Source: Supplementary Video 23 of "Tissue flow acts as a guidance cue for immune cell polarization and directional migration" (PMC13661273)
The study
The authors culture explants of the anterior ventral blood island (ectoderm over mesoderm) on fibronectin, film EM cells moving within the ectoderm, and test what influences their protrusions and direction.

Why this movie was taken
It is an ex vivo optogenetic test. Ectodermal cells mosaically express Opto-ILID-p63DH (with mCherry), designed so that 454-nm light recruits a RhoGEF to the membrane and triggers contraction. An ectodermal region to the side of a forward-moving EM cell was targeted; per the methods, activation began at frame 16 and repeated every five frames. Low fibronectin was used. Left: inverted greyscale confocal image of ectoderm and EM cell; the EM cell carries a red label, probably RFP-membrane (the alternative is Ruby-LifeAct). Right: computed outline of the segmented EM cell, apparently enlarged; blue is retraction, red to orange is protrusion. The activated region is not marked in the two frames seen. Clock 0 to 598 s, about 2 s per frame. Scale bar 25 µm.

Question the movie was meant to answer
What, if anything, happens to the EM cell's shape, protrusions and direction when nearby ectoderm is photoactivated?

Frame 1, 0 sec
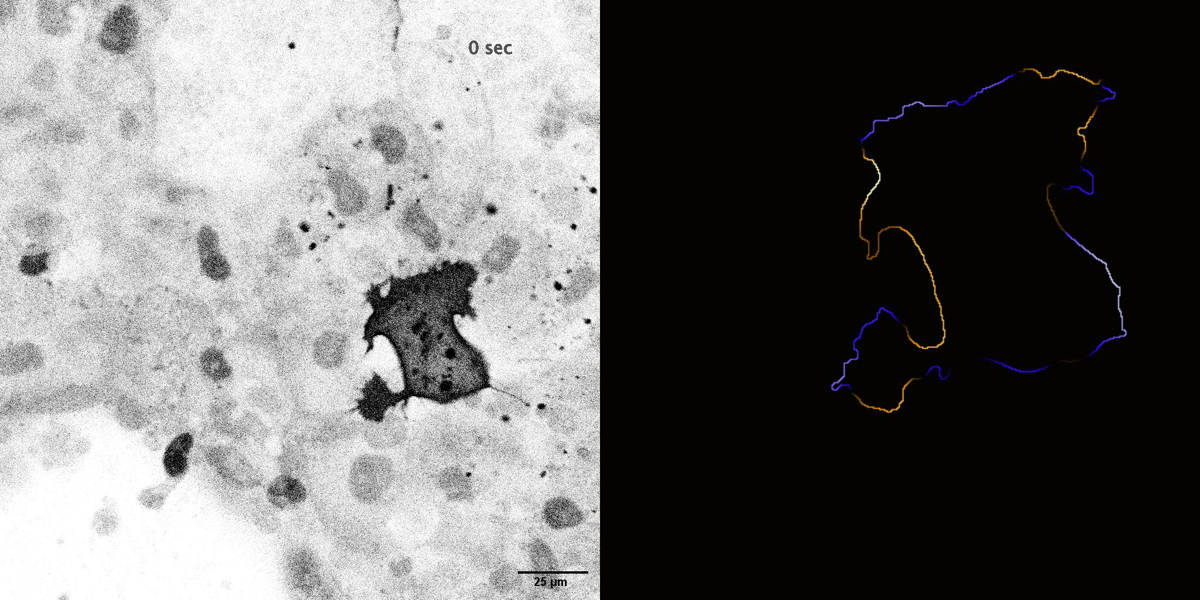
The embryonic myeloid cell is an early, macrophage-like migrant crawling through ectoderm. In migrating cells generally, actin polymerisation extends the front while actomyosin and adhesion turnover retract the rear. The ectoderm is its substrate and may also steer it mechanically. Opto-ILID-p63DH tests this: light should bring the RhoGEF domain to the ectodermal membrane, where active RhoA would drive myosin II contraction. The EM cell's own machinery would not be directly targeted, so a response should come through its neighbours.

This is the baseline, 15 s before the first activation. The EM cell is already polarised, with a broad, ragged front and a smoother rear that trails a thin strand, probably a retraction fibre. Its sides curve inward between attached points, suggesting cortical tension. Near the rear, a spiky lobe joins the body by a narrow neck; it could be a competing protrusion or a slowly detaching one. The outline is mostly retracting at the rear, but protrusion and retraction alternate along the front and sides, so some lateral activity precedes any light. Around it, ectodermal cells show nucleus-like signals of uneven strength, consistent with mosaic expression, so contractile capacity probably varies between neighbours.

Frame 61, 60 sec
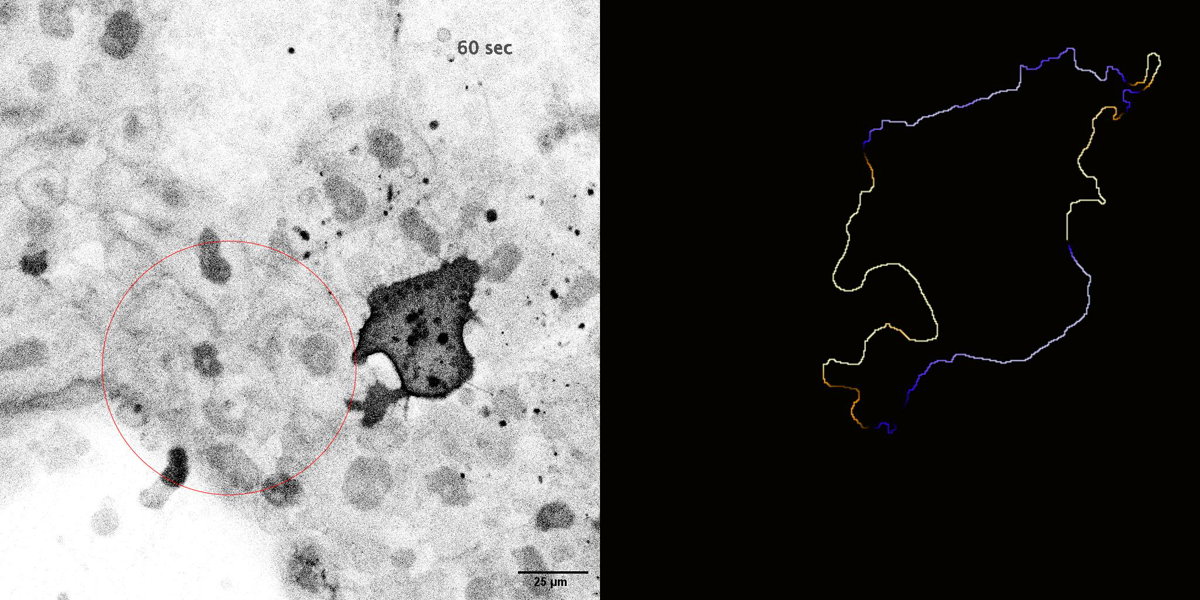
The EM cell is still advancing along its old axis while the targeted ectoderm begins to respond to light. The activation circle appears every 5 s from 15 s. Ectodermal cell outlines sharpen soon after, probably as mCherry-tagged RhoGEF reaches the membrane; outlines beyond the circle suggest recruitment is not strictly confined. The ectoderm shows no net convergence before light, but from about 35 s its imaged area shrinks by 2-3% per minute, and nuclei ahead of the EM cell move 2-3 µm toward it. RhoA-driven contraction would predict this, though myosin activity is not shown. The nucleus nearest the EM cell moves about 4 µm into the circle, but it was already moving that way at a similar speed before light, so it is poor evidence of a response.

Inside the EM cell, granules move 5-6 µm toward the old front and the trailing corner pulls in by about 6 µm and rounds. Meanwhile the near flank extends about 4 µm to the circle's edge, and the rear lobe sends out a projection there. The far forward corner persists, so the cell has not turned. The flank moves about as far as that nucleus, so passive dragging could explain part of this.

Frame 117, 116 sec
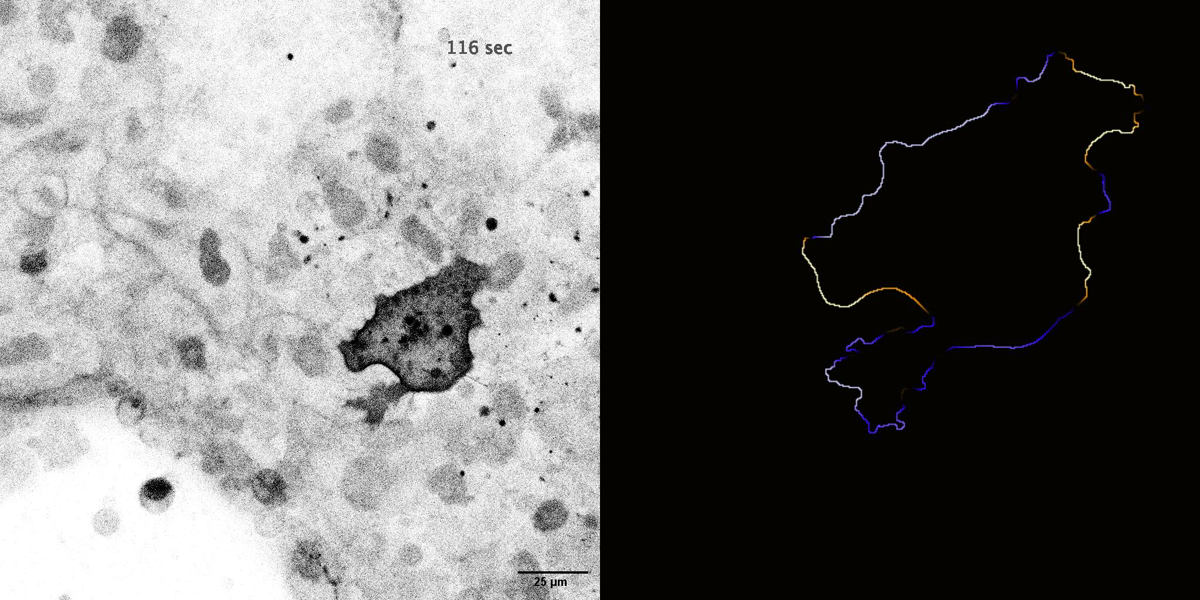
The EM cell is now starting to shift its protrusive activity from its old front toward the activated ectoderm. The flank facing that region barely moves until about 80 s, then broadens and advances about 4 µm, while the adjacent front margin retracts by up to about 4 µm. The far forward corner persists and the internal granules still drift 2-3 µm toward the old front, so this is a reshaped front, not yet a turn.

The activation circle is last drawn at about 75 s, and the ectoderm's convergence then slows to under 1% per minute, as expected if contraction depends on light. The nucleus nearest the EM cell moves about 3 µm further away from it, and a more central one about 6 µm the same way. Nuclei ahead of the old front move about 3 µm toward the EM cell, so ectoderm closing in could account for much of that margin's retreat. At the tissue margin, a dark body rounds up and moves into the open space, probably squeezed out or detaching.

On the flank, passive dragging looks less sufficient, since it outpaces the nearest nucleus while the rear lobe stays put. Probably, local tension favours actin-driven extension on this side, but spontaneous repolarisation remains possible.

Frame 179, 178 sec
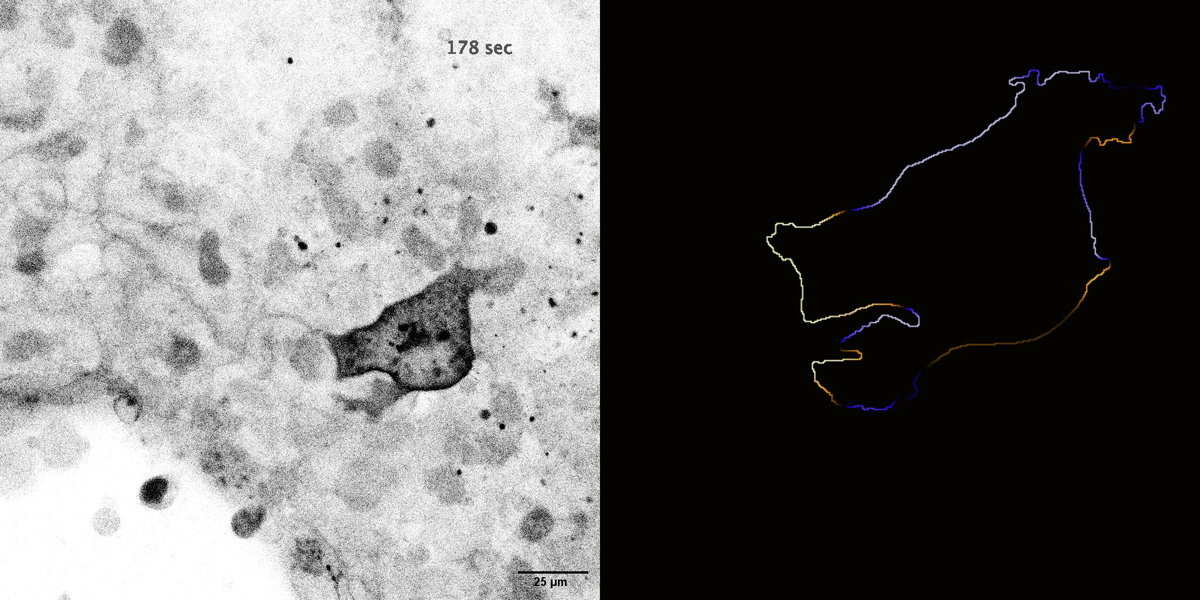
The EM cell now has a definite leading protrusion on the side facing the activated ectoderm, and its old front is being withdrawn. The flank advances fairly steadily by another 5 µm and changes from a pointed tip to a broad, blunt end. Meanwhile, the old front margin loses its small spikes and pulls into a smooth inward curve, as do the bumps on the opposite side. This probably reflects actin assembly becoming concentrated on one side while cortical contraction dominates elsewhere.

The adjacent ectodermal nucleus moves only about 2 µm as the flank reaches it, so passive dragging cannot easily explain this advance. The old front is less clear: its margin retreats by up to about 4 µm while ectoderm ahead of it also moves 1-4 µm toward the cell, so arriving tissue may contribute. Ectoderm deeper in the region still shifts by about 3 µm. The internal granules have reversed and move 1-2 µm away from the old front, suggesting the body is starting to follow. The rear lobe's neck widens and it sends projections toward the activated side. The far corner persists but thins; its outline is unreliable where it overlaps another nucleus. At the tissue margin, a rounded body abruptly breaks free.

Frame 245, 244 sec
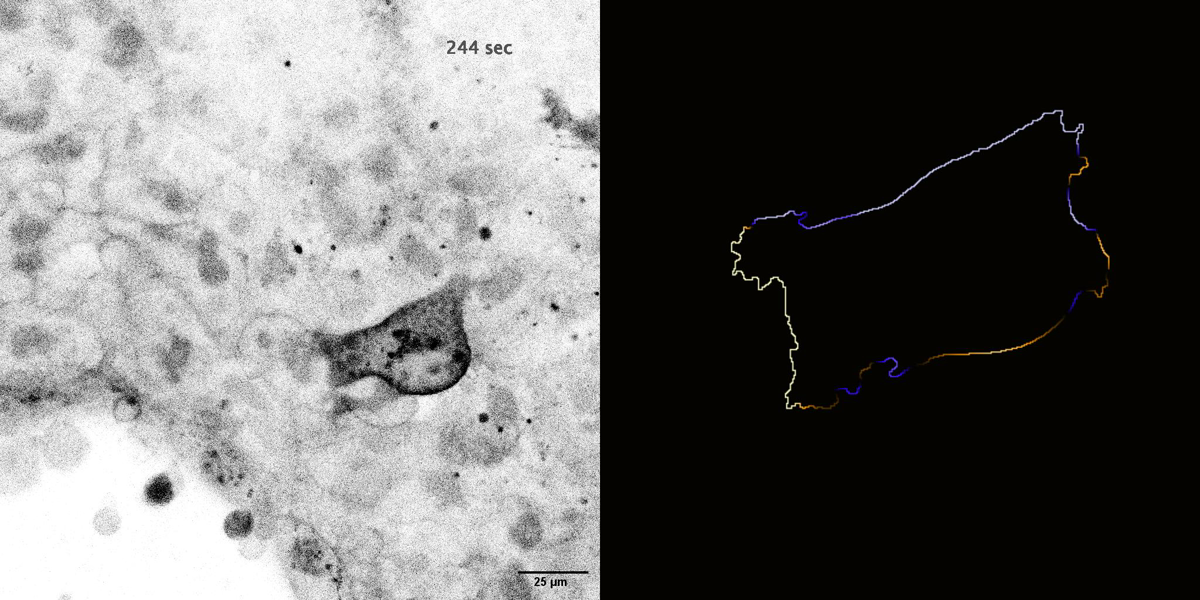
The EM cell keeps extending toward the activated ectoderm, but mainly by stretching, because its rounded rear has barely moved. The leading flank advances about 6 µm, and from about 210 s its upper corner pushes ahead as a small, ragged tip, probably fresh actin-driven exploration. The old front retracts by 3-5 µm and its far corner narrows and shortens, while the granules move about 4 µm away from it. Nuclei ahead of the old front follow by 2-3 µm, so the ectoderm is still closing in there and may push part of that retreat. Front and rear have therefore been reassigned, but traction has probably not yet pulled the trailing edge along.

The rear lobe thins and still points toward the activated region, without merging with the new front; the computed outline bridges a gap that remains open.

The adjacent ectodermal nucleus, moving little until about 200 s, then retreats and dims ahead of the tip. Contraction, pushing by the EM cell, or movement out of focus could each explain this, so dragging is harder to exclude here than in the previous interval.

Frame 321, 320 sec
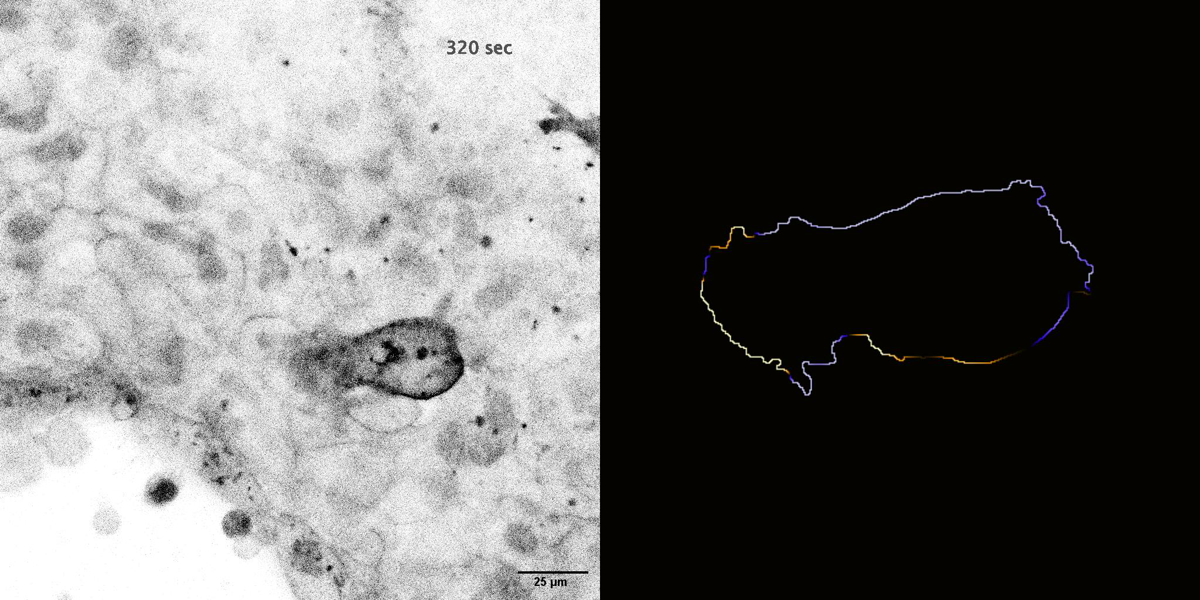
The EM cell has now dismantled its old front and begun to move toward the activated ectoderm, no longer only stretching. The far forward corner narrows to a thread by about 280 s while the body beneath it pulls in, roughly 10 µm in all; the thread is probably a retraction fibre held by a last adhesion. The old front closes into a smooth, rounded edge, as expected if contraction now outweighs actin assembly there.

The new front advances about 5-6 µm more and spreads from a ragged tip into a blunt, diffuse fan. Its gap with the rear lobe fills in, leaving a small spike by 320 s, so the lobe has joined the new front. The fan may be a thin lamella, but its limit is uncertain where it overlaps the ectodermal nucleus.

The granules move another 5-6 µm toward the activated region and the trailing side follows by 2-3 µm, so traction is probably reaching the body. The ectodermal nucleus beside the released corner moves only 2-3 µm in the same direction as the corner, so tissue flow explains a minor part and active retraction probably most of it.

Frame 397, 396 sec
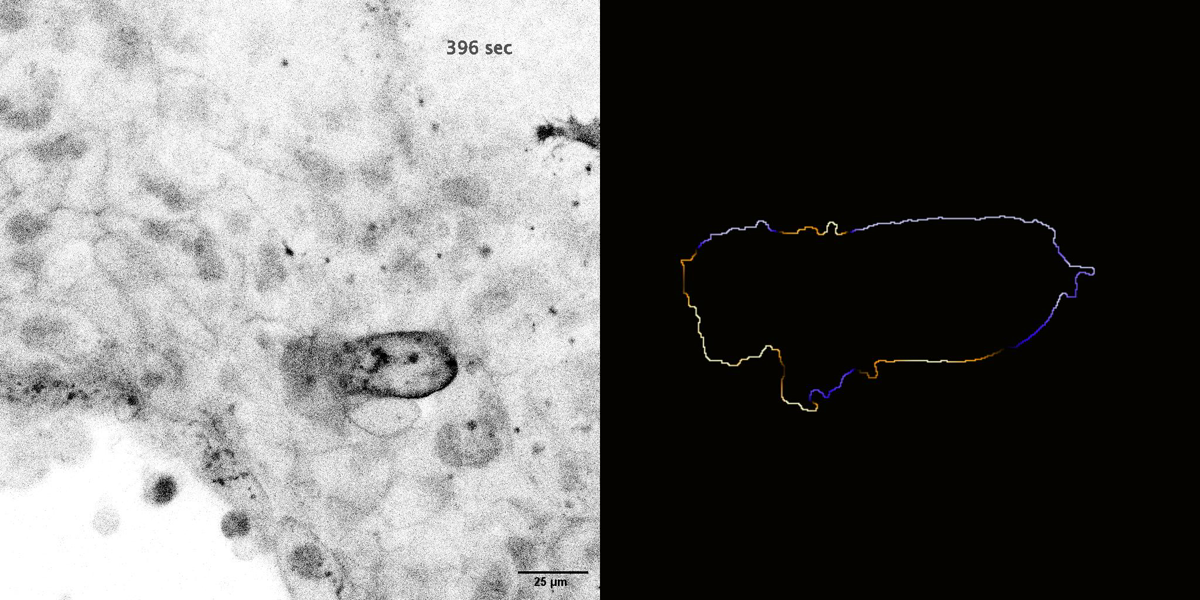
The EM cell is consolidating its new axis toward the activated ectoderm. The last fibre from its old front thins away by about 360 s, probably as the remaining adhesion releases, and that margin flattens inward by roughly 5 µm. The body becomes a smooth capsule, consistent with contraction along its sides and actin assembly concentrated at the new front.

The front advances only about 3 µm, so it has slowed, but it stays broad. Its small spike is replaced by about 345 s by a blunt side lobe that persists, suggesting continued exploration at the leading end. The granules follow by about 4 µm and the trailing edge by 2-3 µm, so the body is now keeping pace. A stub lingers at the rear, perhaps a late attachment.

The round ectodermal cell alongside moves 2-3 µm in the same direction, but a speck just behind the rear moves only about 1 µm, so tissue flow probably carries part of this translocation and active crawling the rest. Beyond the old front, nuclei and dark particles still move about 2-4 µm toward the EM cell.

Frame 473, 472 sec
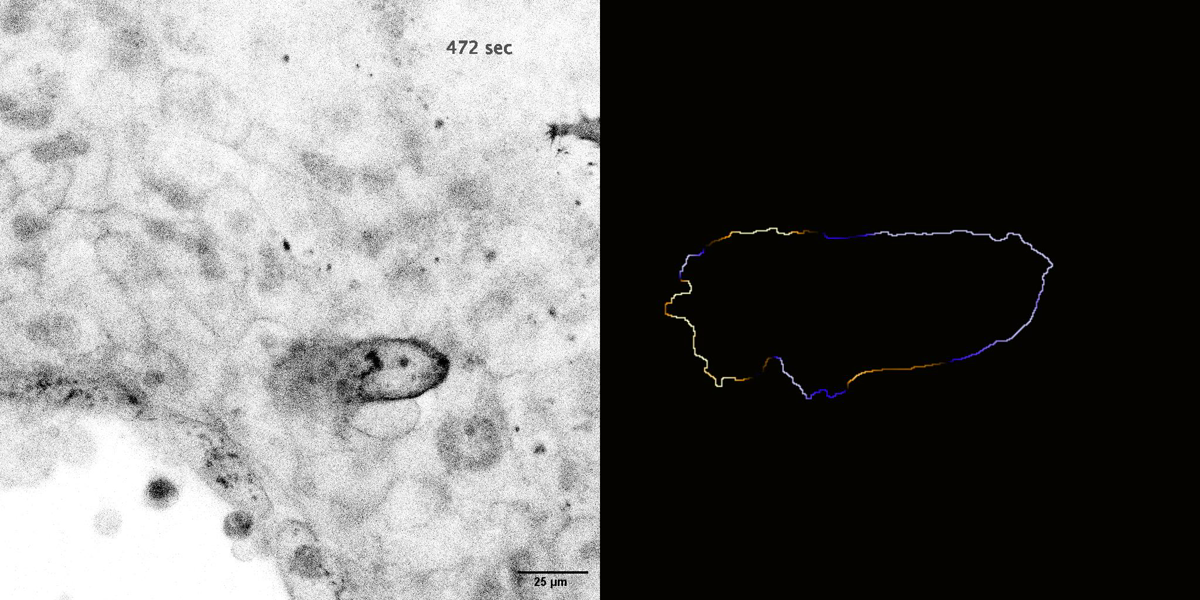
The EM cell is now crawling along its new axis, its rear advancing at least as far as its front. The front nearly stalls until about 435 s, then gains about 2-3 µm and ends in a small tip, probably a renewed burst of actin assembly. The trailing end advances about 3 µm more steadily, and so do the granules. Its stub is gone by about 445 s, and the rear tapers, consistent with adhesion release and contraction.

The side lobe sends out a thin spike around 410-420 s, then shortens, perhaps because protrusion is concentrating at the main front.

A faint speck behind the cell stays in place as the rear withdraws, perhaps left-behind membrane. The round ectodermal cell and particles beyond the old front shift only 1-2 µm, so drift contributes less here. Ectodermal outlines stay visible farther off; no activation has been marked since about 75 s, so a changing focal plane explains new ones better than continued recruitment. A distant dark, spiky body, probably another EM cell, withdraws the opposite way, so this movement is not shared by everything nearby.

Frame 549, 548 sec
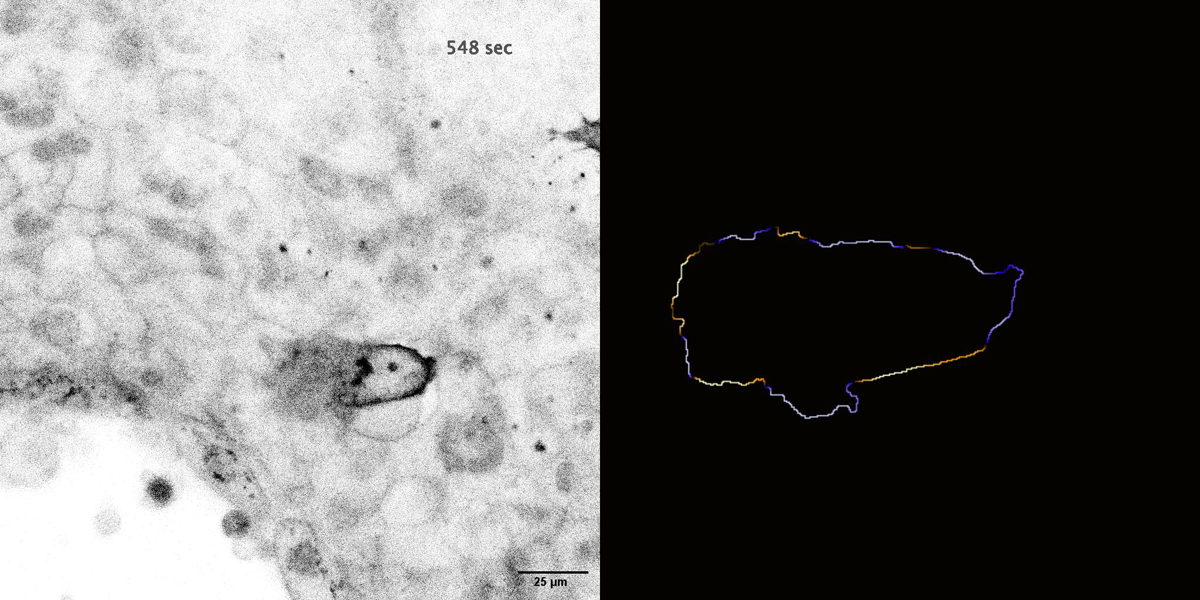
The EM cell keeps its new axis toward the activated ectoderm but is now in a rear-retraction phase, shortening rather than gaining ground at the front. The trailing end moves in steadily by about 5 µm and the internal granules follow by about 4 µm, while the leading edge stays put and its small tip flattens into a blunt margin. Net protrusion there has therefore stalled, perhaps because actin assembly is balanced by retraction or the ectoderm ahead resists entry. Faint, out-of-focus membrane could also hide a thin advance.

From about 510 s a label-rich knob forms at the trailing end, and the flank beside it turns concave. It probably holds membrane gathered at a late attachment while contraction draws in the cortex. The cleft between the front and the side lobe fills by about 535 s and the lobe lengthens again, so exploration beside the main front has not ended.

The round ectodermal cell behind barely moves, which favours active rear retraction over drift.

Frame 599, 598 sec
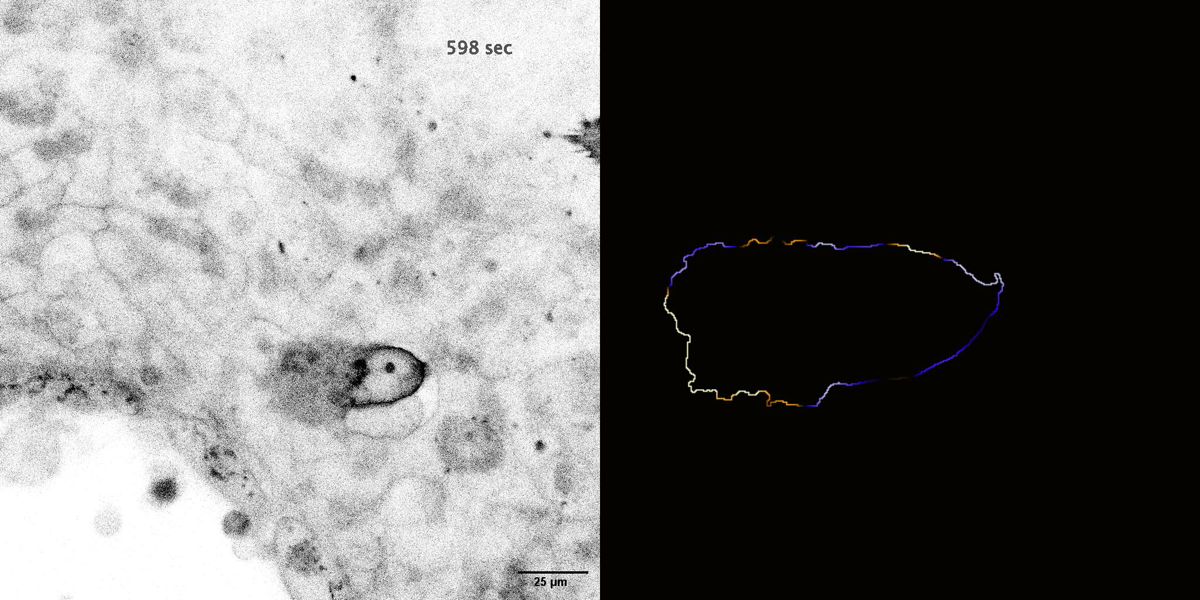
The EM cell remains oriented toward the activated ectoderm, but its translocation has nearly paused. The trailing end still draws in by 2-3 µm, while the internal granules and leading edge barely move, so the cell shortens without carrying its body forward. Cortical contraction is probably outpacing net protrusion, or the ectoderm ahead is resisting entry.

The label-rich knob shrinks to a small point and travels with the rear, fitting gathered membrane better than a fixed attachment. The flank beside it becomes rounded. The side lobe lengthens until about 573 s, then shortens and is largely absorbed by 598 s, so exploration continues without starting a new turn. From about 573 s, darker patches stand out within the fan, either cell material entering focus or the overlapping ectodermal nucleus.

Over the whole movie, the cell rebuilt its front toward the activated region and withdrew the old one, mostly after the last marked activation at about 75 s. Ectoderm ahead of the old front flowed 17-19 µm toward the cell, so steering by tension, pushing by converging tissue and a spontaneous turn all remain possible; tension was not measured and this is one cell with prior lateral activity.

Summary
Embryonic myeloid cells crawl through ectoderm that can also guide them mechanically. Here, light should recruit a RhoGEF to ectodermal membranes, activating RhoA and myosin II in the neighbours rather than the EM cell. At 0 s the EM cell was polarised, with a ragged front, a smoother rear and some lateral activity. Activation was marked every 5 s from 15 to about 75 s. Ectodermal outlines sharpened, and the imaged ectoderm went from no net convergence before light to shrinking by 2-3% per minute, then slowed after the marks ended, consistent with light-driven contraction.

For the first two minutes the EM cell's granules still moved toward its old front. The flank facing the activated region extended slowly at first, then advanced steadily from about 80 s while the adjacent old front withdrew. By 178-244 s it was a broad leading protrusion, but the cell was mostly stretching. By 320 s the far corner of the old front had been reduced to a thread and the body had begun to follow. By 396-472 s the cell was a smooth capsule crawling along its new axis. After that the leading edge stalled while the rear kept retracting, so the cell shortened. Actin assembly at the new front and contraction elsewhere probably drove this, although neither was imaged.

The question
After nearby ectoderm was photoactivated, the EM cell built a new front on the activated side, dismantled its old one and turned toward that region. The movie answers partly: the change in shape and direction is clear, its cause is not. The key frames are 0 s (old polarity), 116 s (flank extending as the adjacent front withdraws), 320 s (old front closed) and 472 s (crawling along the new axis). The granules end about 20 µm toward the activated side, while ectoderm alongside moved about 5 µm that way, so drift alone does not explain the crawl. However, ectoderm ahead of the old front flowed 17-19 µm toward the cell, enough to account for much of the early retreat of that front. The nearest ectodermal nucleus and the flank's side of the cell were already active before light, the baseline was only 15 s, and neither tension nor an unactivated control is shown, so a spontaneous turn remains possible.

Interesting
First, most of the turn followed the last marked activation, and the old corner shrank to a thread only by about 280 s, well after the new front had formed. A brief contraction may set a new polarity that then sustains itself, with adhesion limiting how fast the old front lets go. I am moderately confident in the timing, less in the cause. Imaging talin or paxillin with an actin reporter, while varying fibronectin and the length of activation, would test this.

Second, by 598 s the EM cell has a sharply rimmed rear body and a diffuse fan overlapping an ectodermal nucleus. The fan may be wedging between ectodermal layers, with the stalled front reflecting confinement. Confidence is low, because defocus or the nucleus itself could look similar. Fast z-stacks with differently coloured ectodermal and EM membranes would decide.

Third, the response reaches beyond the circle: outlines sharpen outside it, nuclei well ahead of the EM cell flow toward the cell, and bodies round up and detach at the tissue margin by 178 s. Stray light or transmitted tension could extend the response, but detachment may be unrelated. I am fairly confident in the flow and unsure of its cause. Compare light-only and catalytically inactive RhoGEF controls, with a myosin reporter and laser ablation at increasing distances.

